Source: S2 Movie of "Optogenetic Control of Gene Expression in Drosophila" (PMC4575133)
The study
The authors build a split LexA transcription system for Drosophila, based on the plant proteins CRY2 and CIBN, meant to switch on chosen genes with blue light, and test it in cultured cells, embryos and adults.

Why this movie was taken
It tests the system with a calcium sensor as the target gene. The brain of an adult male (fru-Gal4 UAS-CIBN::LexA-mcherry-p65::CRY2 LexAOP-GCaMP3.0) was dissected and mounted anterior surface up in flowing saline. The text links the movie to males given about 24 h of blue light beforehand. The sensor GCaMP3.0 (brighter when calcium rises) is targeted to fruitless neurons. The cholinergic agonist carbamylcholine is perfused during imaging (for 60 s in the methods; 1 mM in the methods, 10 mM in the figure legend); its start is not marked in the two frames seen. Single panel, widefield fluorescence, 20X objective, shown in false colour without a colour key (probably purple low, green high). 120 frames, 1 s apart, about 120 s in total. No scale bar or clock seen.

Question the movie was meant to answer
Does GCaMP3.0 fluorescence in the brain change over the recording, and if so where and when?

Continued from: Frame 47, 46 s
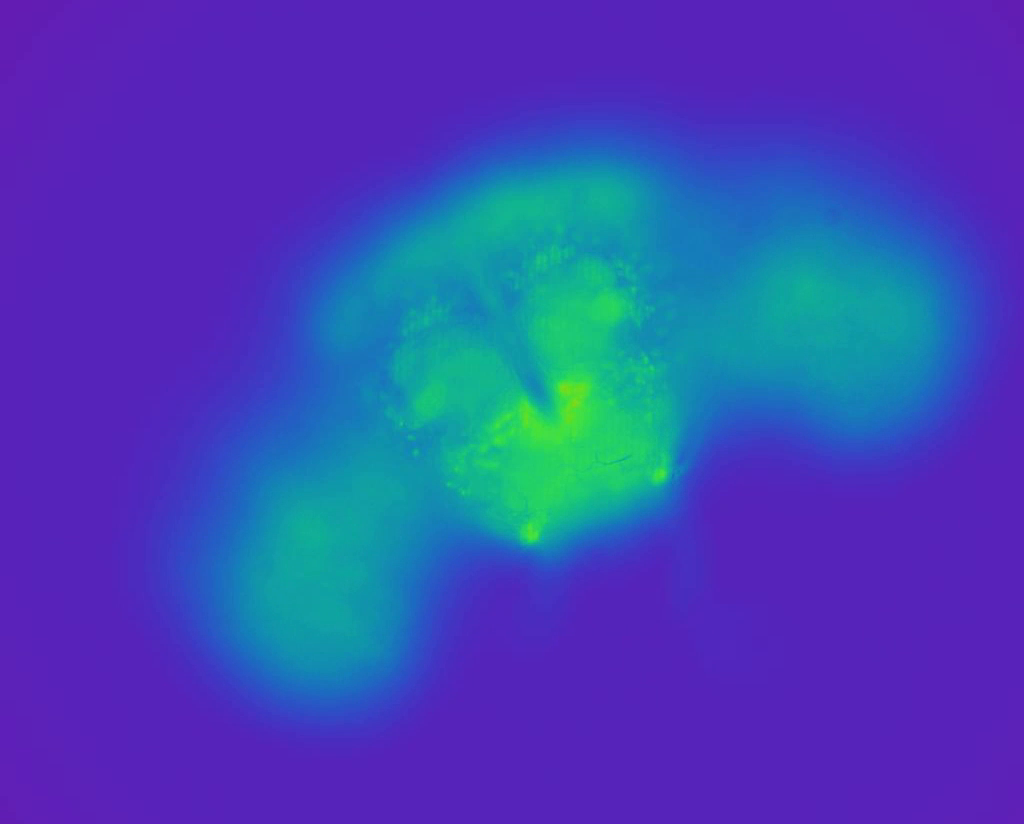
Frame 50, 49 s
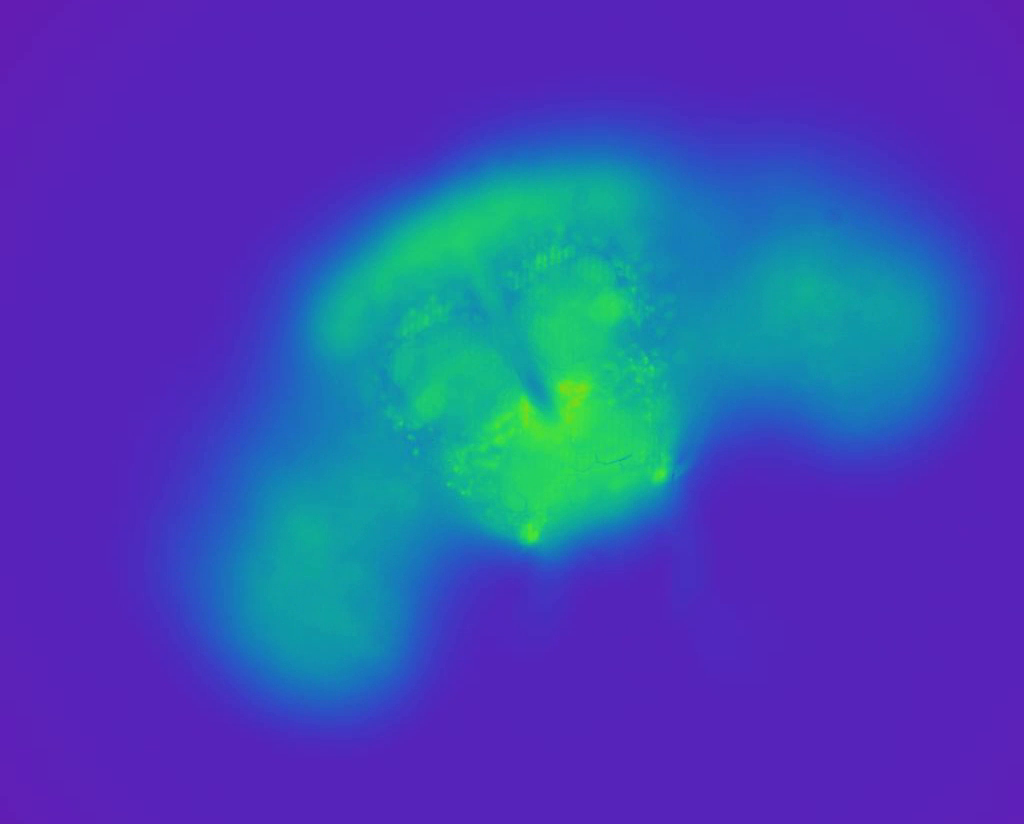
Calcium entry now sweeps along the dorsal brain, while the rest of the fruitless circuitry has almost stopped rising. At 46 s the dorsal band was already bright on its leading side; by 49 s its peak lies near the midline and its lagging lateral end has caught up considerably. Most of the gain comes by 48 s, with a smaller step at 49 s, while the leading end changes little.

A spread over seconds is far slower than axonal or synaptic conduction, so carbamylcholine reaching successive tissue is a likelier pacemaker than a single relayed volley, although slow build-up of network excitation could contribute.

Neuropil around the midline cleft stays at its plateau. The optic lobes, first to respond, are now past their peak: the lateral part of the leading lobe has lost several per cent of its rise since 42 s, in small steady steps, and the other lobe slightly less. That fits receptor desensitisation and calcium clearance starting where the response began. Because the dorsal band rises as they dip, the regions remain on separate time courses.

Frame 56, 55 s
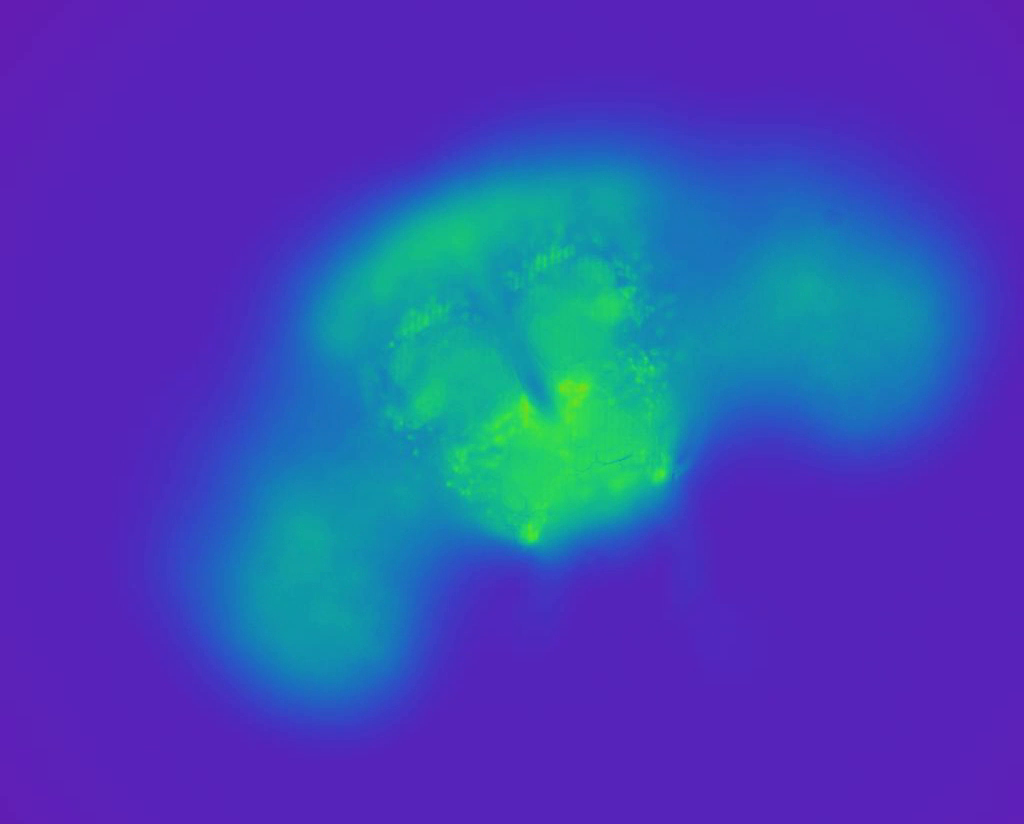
Calcium has begun to fall across much of the fruitless circuitry, joining the decline already under way in the optic lobes. The dorsal brain dims gradually from about 50 s, at a similar pace along its length, so its peak stays near the midline. The neuropil of the lateral patches fades too. Beside the cleft the brightest neuropil also slips, while the lower ventral neuropil and the ventral foci nearby stay close to their peak, which argues against dimmer illumination.

The lower ventral neuropil rose before the dorsal band yet outlasts it, so drug arrival alone cannot set these time courses. If carbamylcholine is still present, as a 60 s application would suggest, nicotinic receptor desensitisation and calcium pumping now probably outweigh entry dorsally. Stronger recurrent drive or slower clearance could sustain the ventral signal; early washout is another possibility.

Some cells still gain calcium. The row of puncta dorsal to the weaker lateral patch peaks at about 52 s, and beside it one compact spot, probably a single soma, emerges between about 51 and 55 s while the surrounding glow falls. Much of the later contrast elsewhere comes from that falling glow.

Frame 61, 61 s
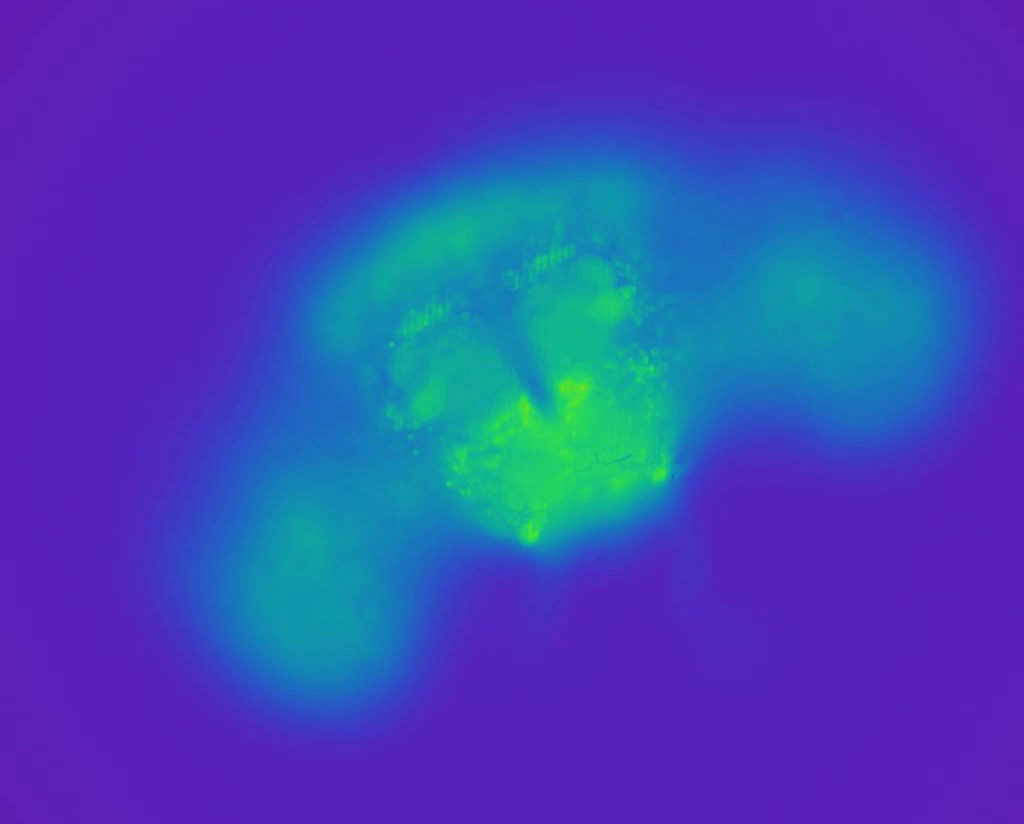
Calcium keeps draining slowly from the dorsal brain and the neuropil of the lateral patches, and it now falls clearly in the bright neuropil beside the midline cleft as well, while the lower ventral neuropil largely holds its raised level. The dorsal band dims in small, gradual steps with no abrupt drop, and has lost about a third of its rise. The optic lobes continue their shallow decline, the leading lobe ahead of the other.

The rise took only seconds in each region, so this fall is much slower. GCaMP3.0 releases calcium within about a second, so sensor kinetics are unlikely to set the pace. More probably, pumps and exchangers are removing calcium against continuing entry through partly desensitised nicotinic receptors, or carbamylcholine is leaving the tissue slowly.

The ventral foci change only slightly, but they are weak evidence against bleaching if they are autofluorescent or lit by their surroundings. The persistent lower ventral neuropil is better evidence, since uniform bleaching should dim it too. No second wave appears, so there is no sign of renewed network excitation.

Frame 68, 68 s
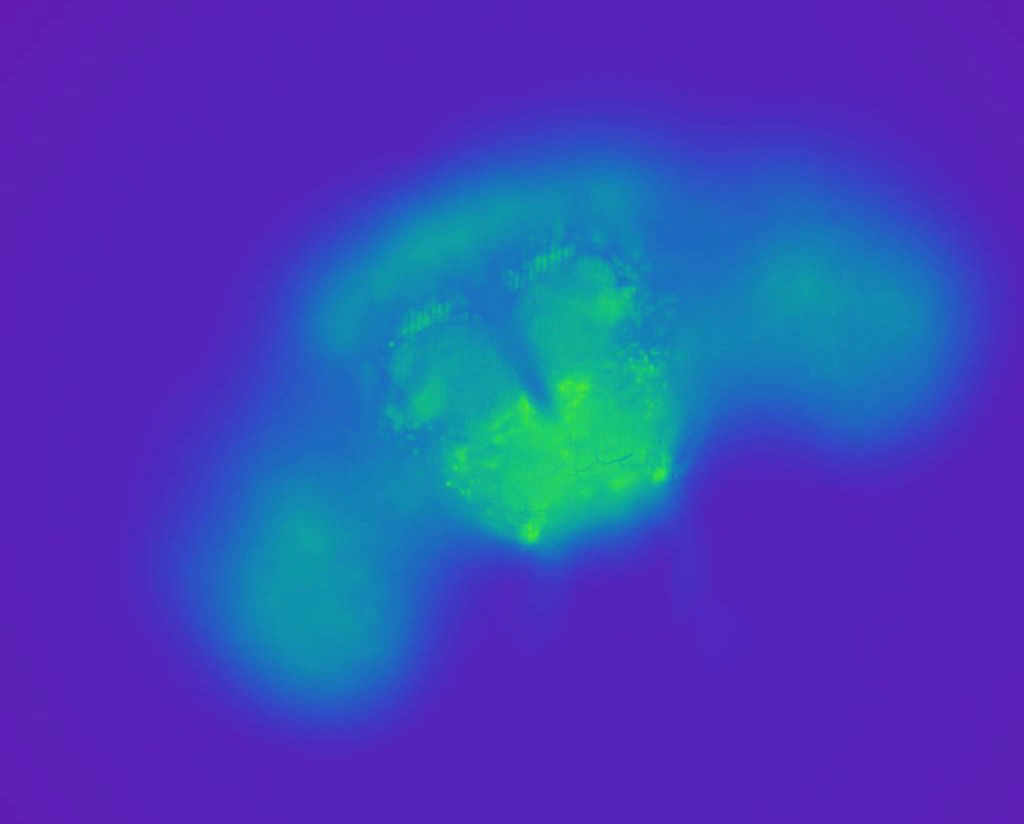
Calcium keeps draining slowly, and the decline now differs within the ventral brain. Neuropil beside the midline cleft falls almost as fast as the dorsal band, whereas the lower ventral neuropil gives up only a little. The dorsal band loses more signal along its length, both lateral patches fade between their brighter compartments, and the optic lobes slip slightly. The compartments and the rows of puncta therefore remain conspicuous mainly because the neuropil around them is falling. Puncta in the ventral tissue nearer the cleft are already fading.

These differences raise a second possible source. Carbamylcholine also activates muscarinic receptors, and in flies type A couples through Gq, which can release stored calcium. Its net effect differs between cells: in mushroom-body Kenyon cells it inhibits odour responses (PMC6641838). Muscarinic signalling could thus prolong calcium ventrally and, if Kenyon cells contribute to the dorsal band, hasten recovery there; recruited GABAergic inhibition or stronger ventral network drive are alternatives. These are guesses, and the movie cannot separate them. The ventral foci dim slightly, and no region starts a new rise.

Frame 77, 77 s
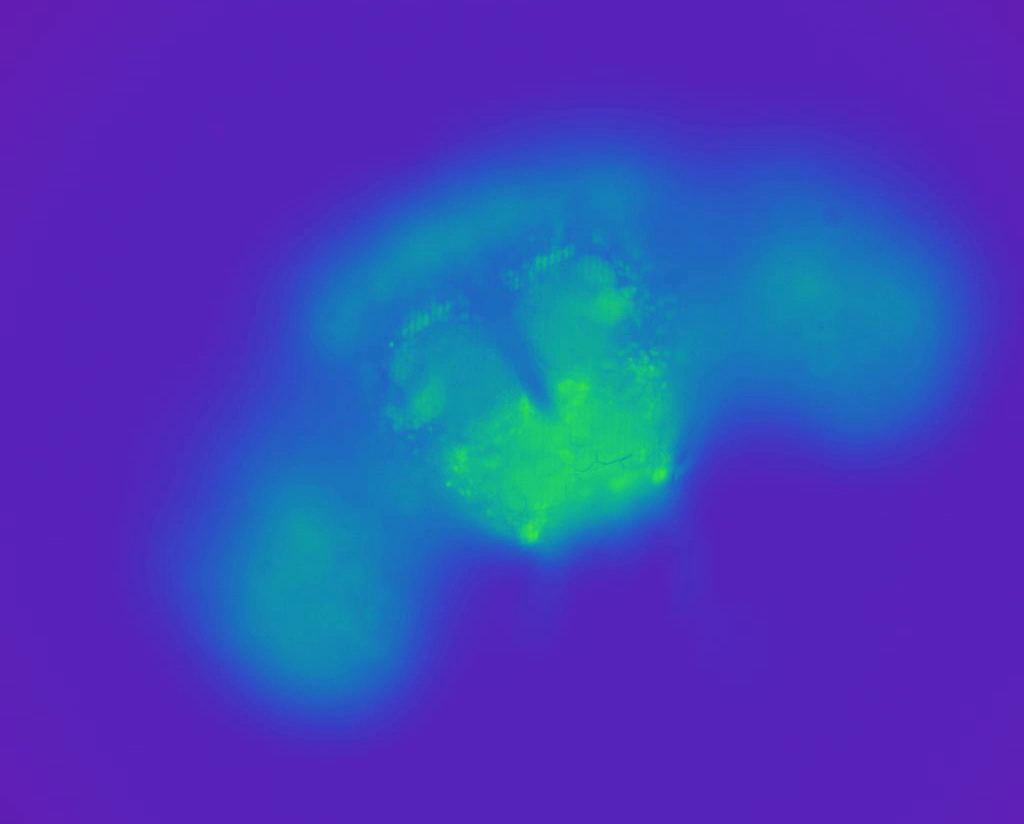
Calcium keeps falling across the central brain, and beside the midline cleft roughly half of the rise has now gone. The dorsal band near the midline has lost still more, and the lateral patches and the tissue medial to them are about halfway back. Lower ventral neuropil dims slowly and keeps most of its rise, and the optic lobes slip slightly. The ventral neuropil is still the brightest region, but its recovery is uneven: early beside the cleft, late near the ventral edge.

If the rise at about 33 s marked carbamylcholine's arrival, a 60 s application would still be under way. The decline would then reflect nicotinic receptor desensitisation and calcium extrusion gaining on entry, rather than washout, although the true start remains unknown.

The slow fall now visible in the lower ventral neuropil weakens my earlier use of it against bleaching. The nearly flat first 30 s still argue against much of it, but calcium-bound GCaMP absorbs more excitation light and could bleach faster than at rest, so a small contribution is possible.

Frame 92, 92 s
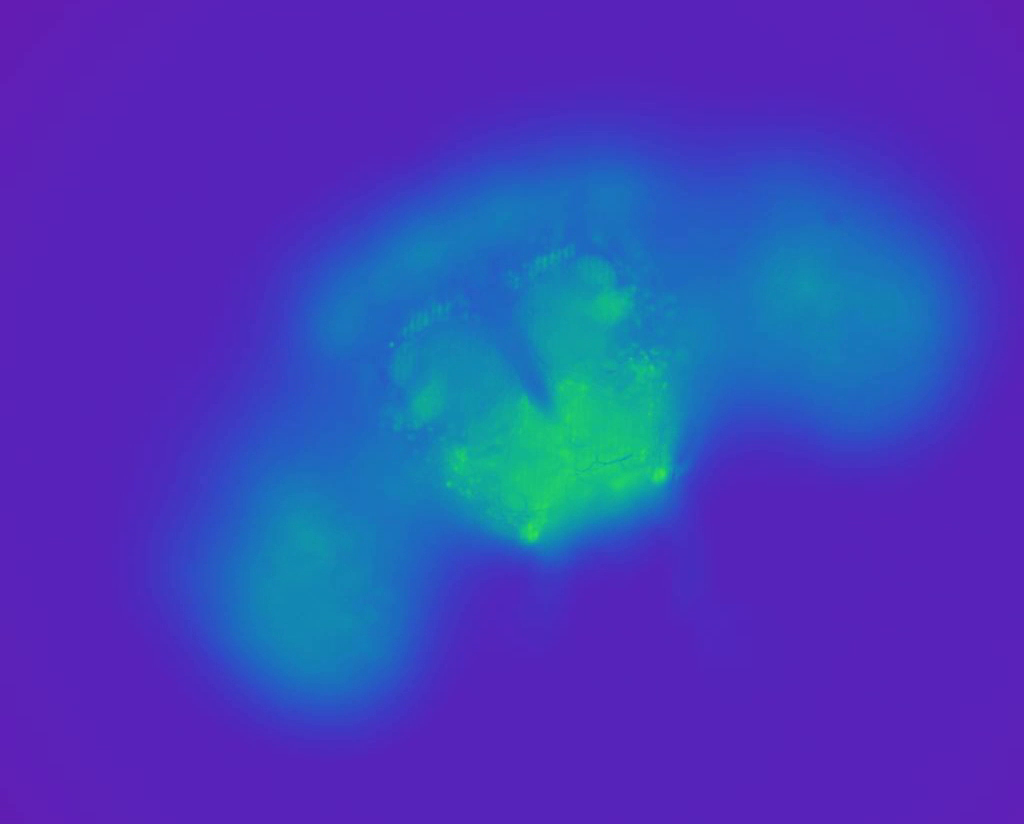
Calcium keeps falling slowly across the fruitless circuitry, and the rows of somata-like puncta now fade along with the neuropil. From 77 to 92 s the ventral neuropil and dorsal band dim in shallow steps, the rows dorsal to the lateral patches lose brightness and contrast, and the optic lobes slip slightly. If the puncta are somata, their cytoplasm is now clearing calcium too, rather than merely standing out against a falling background.

Recovery is still incomplete: the optic lobes and lower ventral neuropil keep more than half of their rise. Because carbamylcholine resists cholinesterase, a residual current through partly desensitised nicotinic receptors could sustain this, with muscarinic signalling possibly contributing.

The decline is slowing in the central brain, as it would if calcium were relaxing toward a new balance between entry and extrusion, and no step marks a washout. The ventral foci also dim, and come close to their starting brightness while the glow around them is still raised, so some bleaching grows harder to exclude.

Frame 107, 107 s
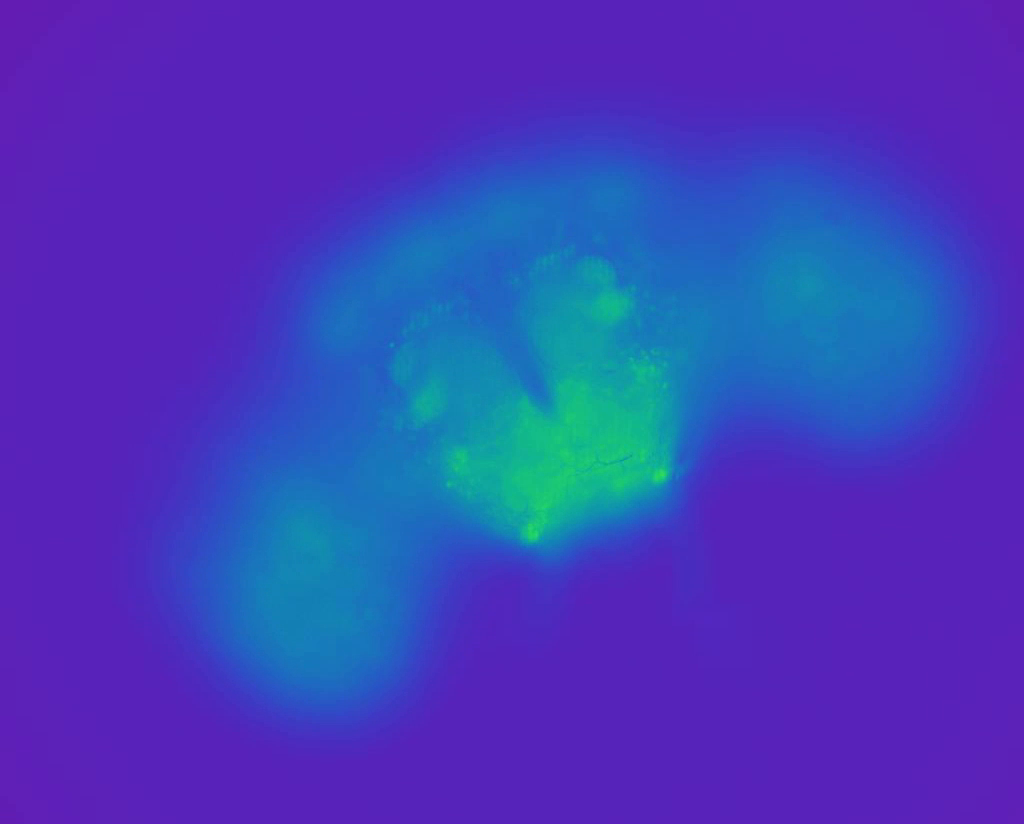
Calcium is levelling off in parts of the central brain while the somata-like puncta still fade. From 92 to 107 s the rows dorsal to the lateral patches lose contrast, most on the weaker side, and puncta in the ventral tissue lose a little. The lateral patches and the tissue medial to them almost stop falling with roughly 40–50% of their rise left. The dorsal band and optic lobes slip only slightly, and the ventral neuropil stays raised. The fine ventral crease and the edges of the lateral compartments remain sharp, so defocus is not an obvious cause, although puncta at another depth could still blur.

If the puncta are somata, the difference may mean that entry persists longer in the neurites, where fly neurons receive most of their cholinergic synapses, while the cell bodies clear.

If carbamylcholine arrived near 33 s and was applied for 60 s, washout should have begun around 93 s. No region falls faster after that, so the drug may be leaving the tissue slowly, or desensitisation may already have removed most of its effect.

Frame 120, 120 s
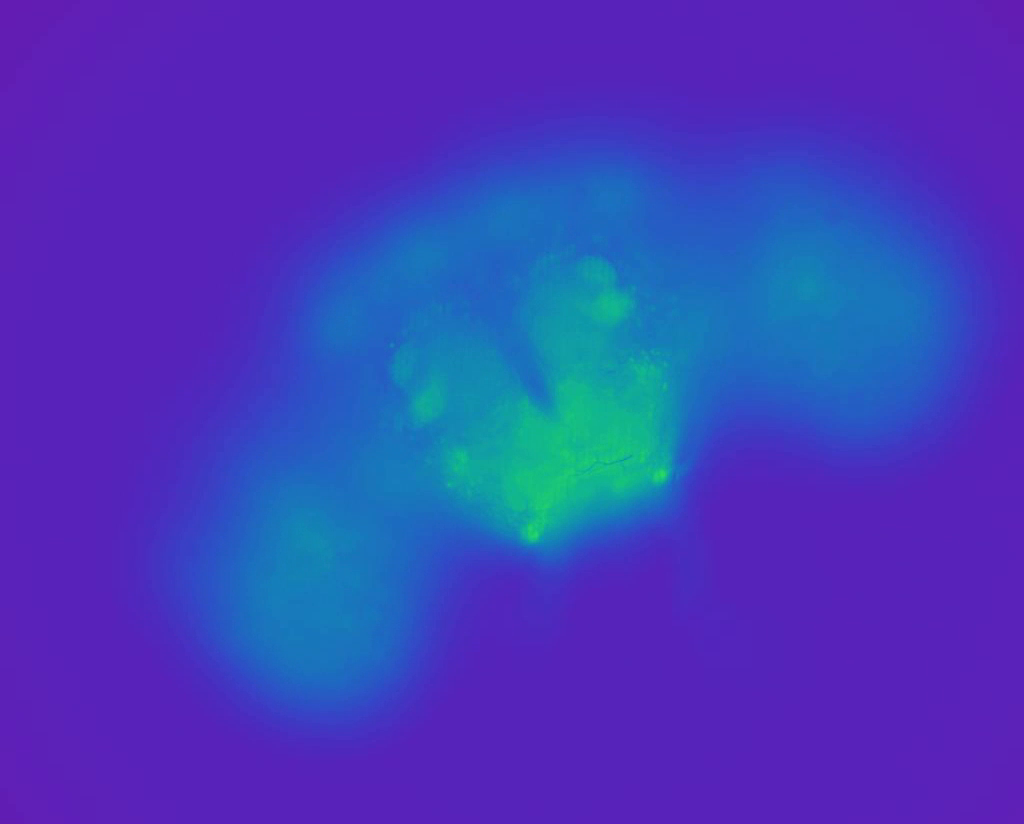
The fruitless circuitry ends the recording still partly loaded with calcium. From 107 to 120 s the somata-like puncta, especially the rows dorsal to the lateral patches, continue to fade. The lower ventral neuropil and optic lobes decline slowly, the dorsal band loses only a little more, and the lateral patches hold level. All remain brighter than before the rise, from about a fifth of the rise in the dorsal midline to about half in the lower ventral neuropil. Slow calcium extrusion against a residual drug-driven entry still fits best. The ventral foci are back at or slightly below their starting brightness amid raised glow, which suggests some bleaching or a small focus change. Full recovery, if it occurs, lies beyond this movie.

Taken together, calcium rose from about 33 s in the optic lobes, then in the central and ventral neuropil, and last in the dorsal brain, before declining at regionally different rates, in the leading optic lobe from about 45 s and more widely from about 50 s. The light-induced GCaMP3.0 therefore appears functional and abundant enough to report activity. This brain alone cannot show that expression depended on light, or that carbamylcholine caused the rise: that needs dark-reared and saline-only controls.

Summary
In this male brain, fru-Gal4 drives the two halves of a light-gated transcription factor. Blue light joins CRY2 to CIBN, bringing p65 to LexA and switching on GCaMP3.0. That step belongs to the day before imaging; the movie follows calcium through sensor already made. Calcium stayed near its starting level for about 30 s. From about 33 s it rose in the optic lobes, by 38 s strongly in neuropil beside and ventral to the midline cleft, and from about 40 s clearly in the dorsal brain, which peaked near 48–50 s. Somata-like puncta appeared along the neuropil margins. Calcium then fell, in the leading optic lobe from about 45 s and in the dorsal brain and lateral patches from about 50 s. Neuropil beside the cleft followed closely, the lower ventral neuropil later, and all stayed above baseline at 120 s. Carbamylcholine probably depolarised neurons through nicotinic receptors, directly and through excited partners; in other work at least 97% of fruitless neurons express a nicotinic receptor subunit (PMC9891730). Receptor desensitisation and calcium extrusion could explain the slow decline, with some bleaching possible.

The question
Yes, GCaMP3.0 fluorescence changes, and the movie answers where and when clearly at the level of regions. The signal is steady from 0 to 30 s, rises from about 33 s in the optic lobes and centrally by 38 s, and is strong across all regions by 49 s. By 68 s the dorsal brain and the neuropil beside the cleft are well into decline while the lower ventral neuropil keeps most of its rise, and 120 s shows partial recovery. The ventral foci brighten roughly in step with the glow around them and are back near their starting level at 120 s, so they may not respond themselves. Cells within the rows of puncta cannot be resolved. The cause is answered only partly: the drug's start is unmarked, and without saline-only and dark-reared controls this brain cannot show that carbamylcholine caused the rise or that light caused sensor expression.

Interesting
1. Onset order does not predict recovery: the optic lobes and lower ventral neuropil rise before the dorsal midline, yet keep about half of their rise at 120 s, when it keeps about a fifth. Drug access may set onset, and receptor type or network drive the decay; type A muscarinic receptors, for example, inhibit Kenyon cells (PMC6641838). The difference is clear, the cause uncertain, and the false-colour scale makes the fractions approximate. Reversing the flow direction, tetrodotoxin, and separate nicotinic and muscarinic blockers would test this.

2. Rows of puncta dorsal to the lateral patches become distinct during the response, are conspicuous at 68 s, and have largely faded by 120 s while ventral neuropil stays raised. One compact spot beside them emerges only at about 51–55 s, as its surroundings fall. Somata may fill late and clear sooner than neurites. I am moderately sure they are somata, less sure of the kinetics, since focus could contribute. Two-photon volumes with a nuclear marker would test it.

3. In each lateral pair, the compartment that is faint at rest steps up at about 34–35 s, ahead of its neighbours, then slows before joining the main rise. The compartment bright at rest rises more slowly than the medial tissue at first, but nearly as much in the end. If they are fruitless glomeruli, sensory terminals and central processes may contribute separate phases. This is speculative; restricting GCaMP to receptor neurons or projection neurons would test it.

